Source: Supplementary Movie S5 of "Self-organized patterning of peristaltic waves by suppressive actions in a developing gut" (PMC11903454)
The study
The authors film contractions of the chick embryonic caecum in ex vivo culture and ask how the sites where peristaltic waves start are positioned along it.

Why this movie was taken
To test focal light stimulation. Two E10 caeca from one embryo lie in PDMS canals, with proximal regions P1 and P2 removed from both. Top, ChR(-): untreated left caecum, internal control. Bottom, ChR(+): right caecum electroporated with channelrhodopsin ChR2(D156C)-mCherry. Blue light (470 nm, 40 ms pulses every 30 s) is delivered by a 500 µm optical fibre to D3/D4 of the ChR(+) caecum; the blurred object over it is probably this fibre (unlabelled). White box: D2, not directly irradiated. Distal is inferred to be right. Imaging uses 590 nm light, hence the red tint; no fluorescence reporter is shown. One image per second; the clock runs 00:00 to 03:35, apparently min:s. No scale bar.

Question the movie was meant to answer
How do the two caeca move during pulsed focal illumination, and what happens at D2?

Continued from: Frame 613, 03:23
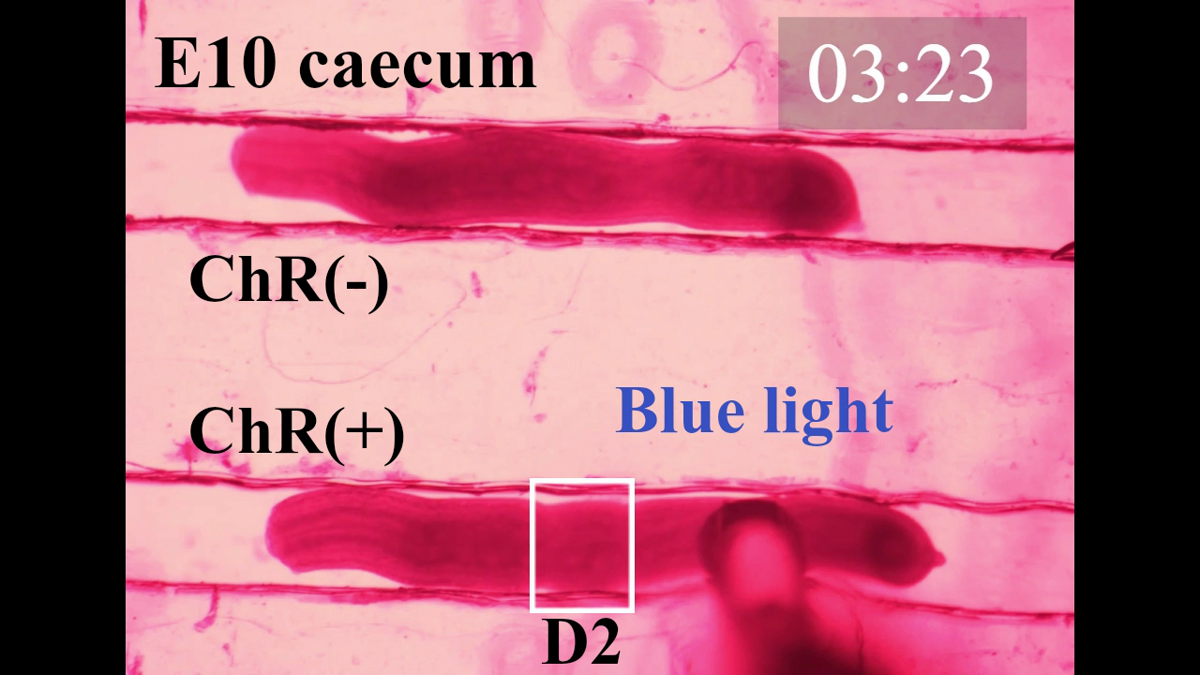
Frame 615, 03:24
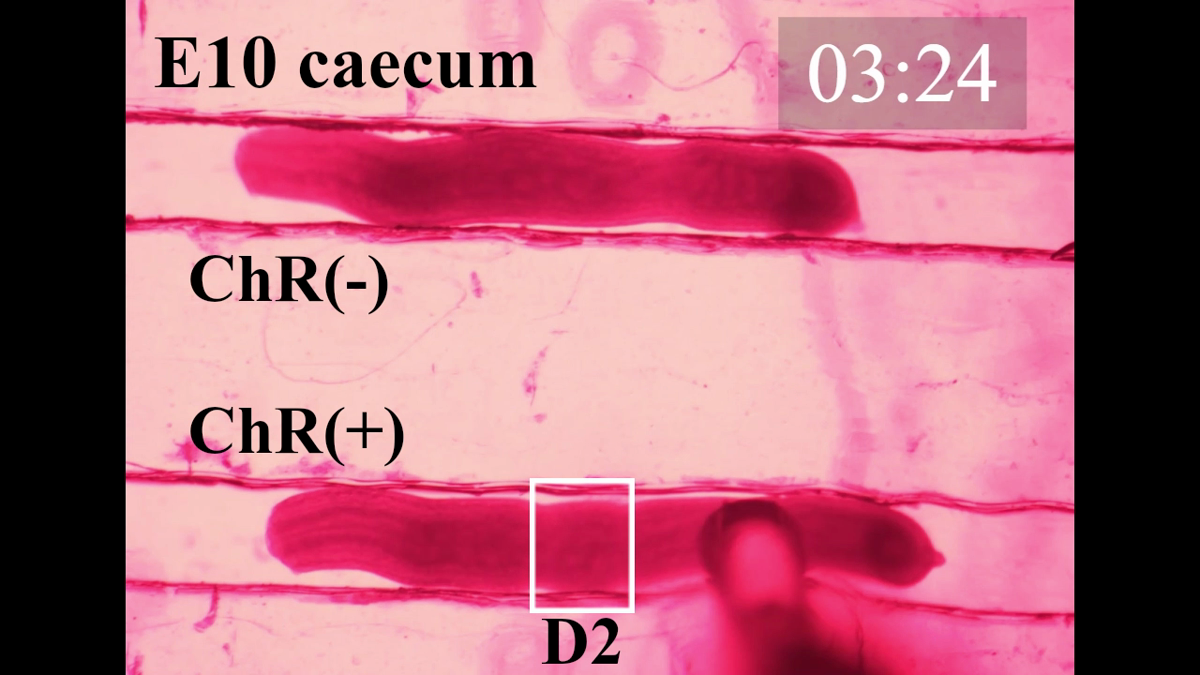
The control's proximal wave has probably just passed its peak at the cut end. Having been driven outward up to 03:23, that end now draws back very slightly, while the wall behind it stays narrow and pale. The last muscle rings are therefore still shortened but probably starting to lose force, letting the stretched tissue recoil; with only one second and a tiny shift, this is tentative. The distal constriction moves too slowly to show an advance toward the tip in this second.

The ChR(+) caecum does not visibly change about 4 s after its seventh pulse. The stretch beside the fibre keeps its calibre. The pulse label disappears, which marks only the end of an annotation. Any depolarisation of the lit cells would be invisible here, so the forecast contraction beside the fibre at about 03:33–03:35 remains untested.

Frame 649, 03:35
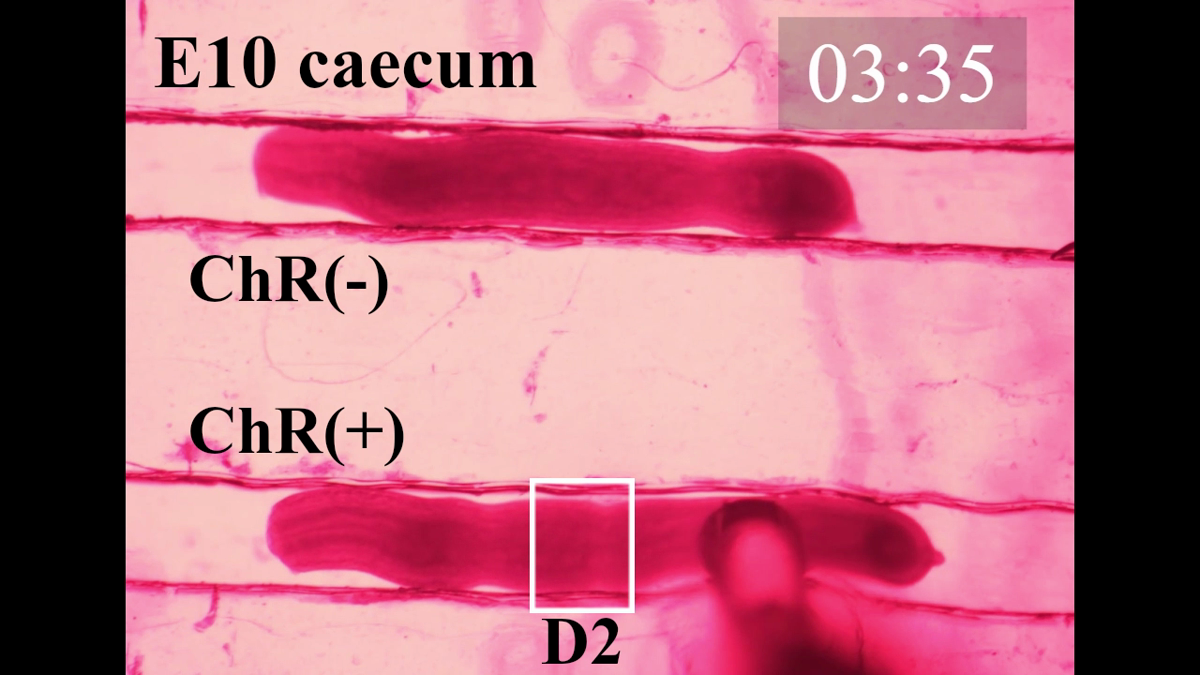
The control's wave finishes in both directions. Its cut end draws back steadily and widens from 03:24 to 03:35 as the last proximal muscle rings relax. The distal constriction creeps toward the blind tip and deepens, compacting the tip into a darker cap while the wall behind it widens. Muscle near the tip has therefore recovered enough to be recruited again, though conduction is slower than in the previous wave, perhaps because it was excited recently.

In the ChR(+) caecum the stretch beside the fibre starts to contract at about 03:34, some 14 s after the seventh pulse and within my forecast. The dent in D2's distal half by 03:35 is the wave that began beside the fibre near 03:06, and the pale narrowing proximal to D2 is the one before it.

Seven pulses were thus each followed after about 13–15 s by a contraction beside the fibre. The six completed ones each launched a wave toward D2, consistent with excitation spreading from lit to unlit muscle. Because one contraction preceded any marked pulse and the control can start waves at a similar interval, changing the pulse period would be the decisive test.

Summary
Each caecum is a muscular tube in which a contracting ring probably excites coupled neighbours while the muscle behind it relaxes. Other work suggests this is largely myogenic in embryonic gut.

In the ChR(+) caecum, contractions began just proximal to the fibre at about 00:04, 00:34, 01:04, 01:34, 02:05, 02:35, 03:06 and 03:34. All but the first followed a marked pulse (00:20, then about every 30 s) by about 13–15 s. Each of the first seven spread both ways, and its proximal limb moved toward D2; the eighth was only starting when recording ended. Crossing D2 took about 40 s, so mid-D2 was pinched about half a minute after each launch. One wave was already in D2 at 00:00.

The control showed no clear constriction for about 90 s, then made spontaneous waves from several sites. One left the tip region by 01:45 and reached the cut end by 02:19. At about 02:28 one started at the cut end and at 02:33 another near mid-length; they met and stopped at about 02:40, while the second wave's distal limb neared the tip by 02:53. A last wave arose near mid-length at about 03:02 and split into opposite-moving fronts.

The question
The movie answers partly. It clearly shows how both caeca move. Pulses are followed by contractions beside the fibre, and distal-to-proximal waves then cross unlit D2, while the control contracts less regularly and from changing sites. Mid-D2 pinches (about 00:33, 01:05, 01:37, 02:08, 02:40 and 03:11) came 11–20 s after the latest pulse, but each can be followed back to a contraction beside the fibre one cycle earlier. The first therefore began before any marked pulse, and for the rest the delay from a candidate triggering pulse is about 44–51 s. This fits excitation spreading from lit D3/D4 into D2.

Causation is less secure. A contraction preceded any marked pulse, the fibre hides much of the lit wall, and two control waves began near mid-length about 30 s apart. Distal-to-proximal travel also occurs without ChR2. A ChR(+) caecum before light, a lit ChR(-) caecum and different pulse periods would separate pacing from coincidence.

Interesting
1. The control's wave origin moved between the tip region, cut end and mid-length, and two opposing fronts cancelled where they met. The pacemaker may be whichever coupled cells recover first. I am confident of the movement, less of the cause. Calcium imaging over many waves, with and without gap-junction blockers, would test it.

2. Successive ChR(+) waves travelled farther before fading: the first stopped near D2's proximal border (about 00:15), the second just beyond it (about 00:55), and later ones reached the cut end (about 01:47, 02:16, 02:43 and 03:16), pushing it outward each time. Repeated beats may raise excitability or tone in the proximal wall. The sequence is clear but its cause is a guess. Calcium imaging before, during and after a pulse train would test it.

3. Distal to the fibre, the wall narrowed visibly only after alternate contractions (about 00:12, 01:17, 02:15 and 03:16). Muscle there may recover too slowly to follow every 30 s beat; with the fibre in the way I am only moderately sure. Lengthening the pulse interval should restore one-to-one conduction if so.

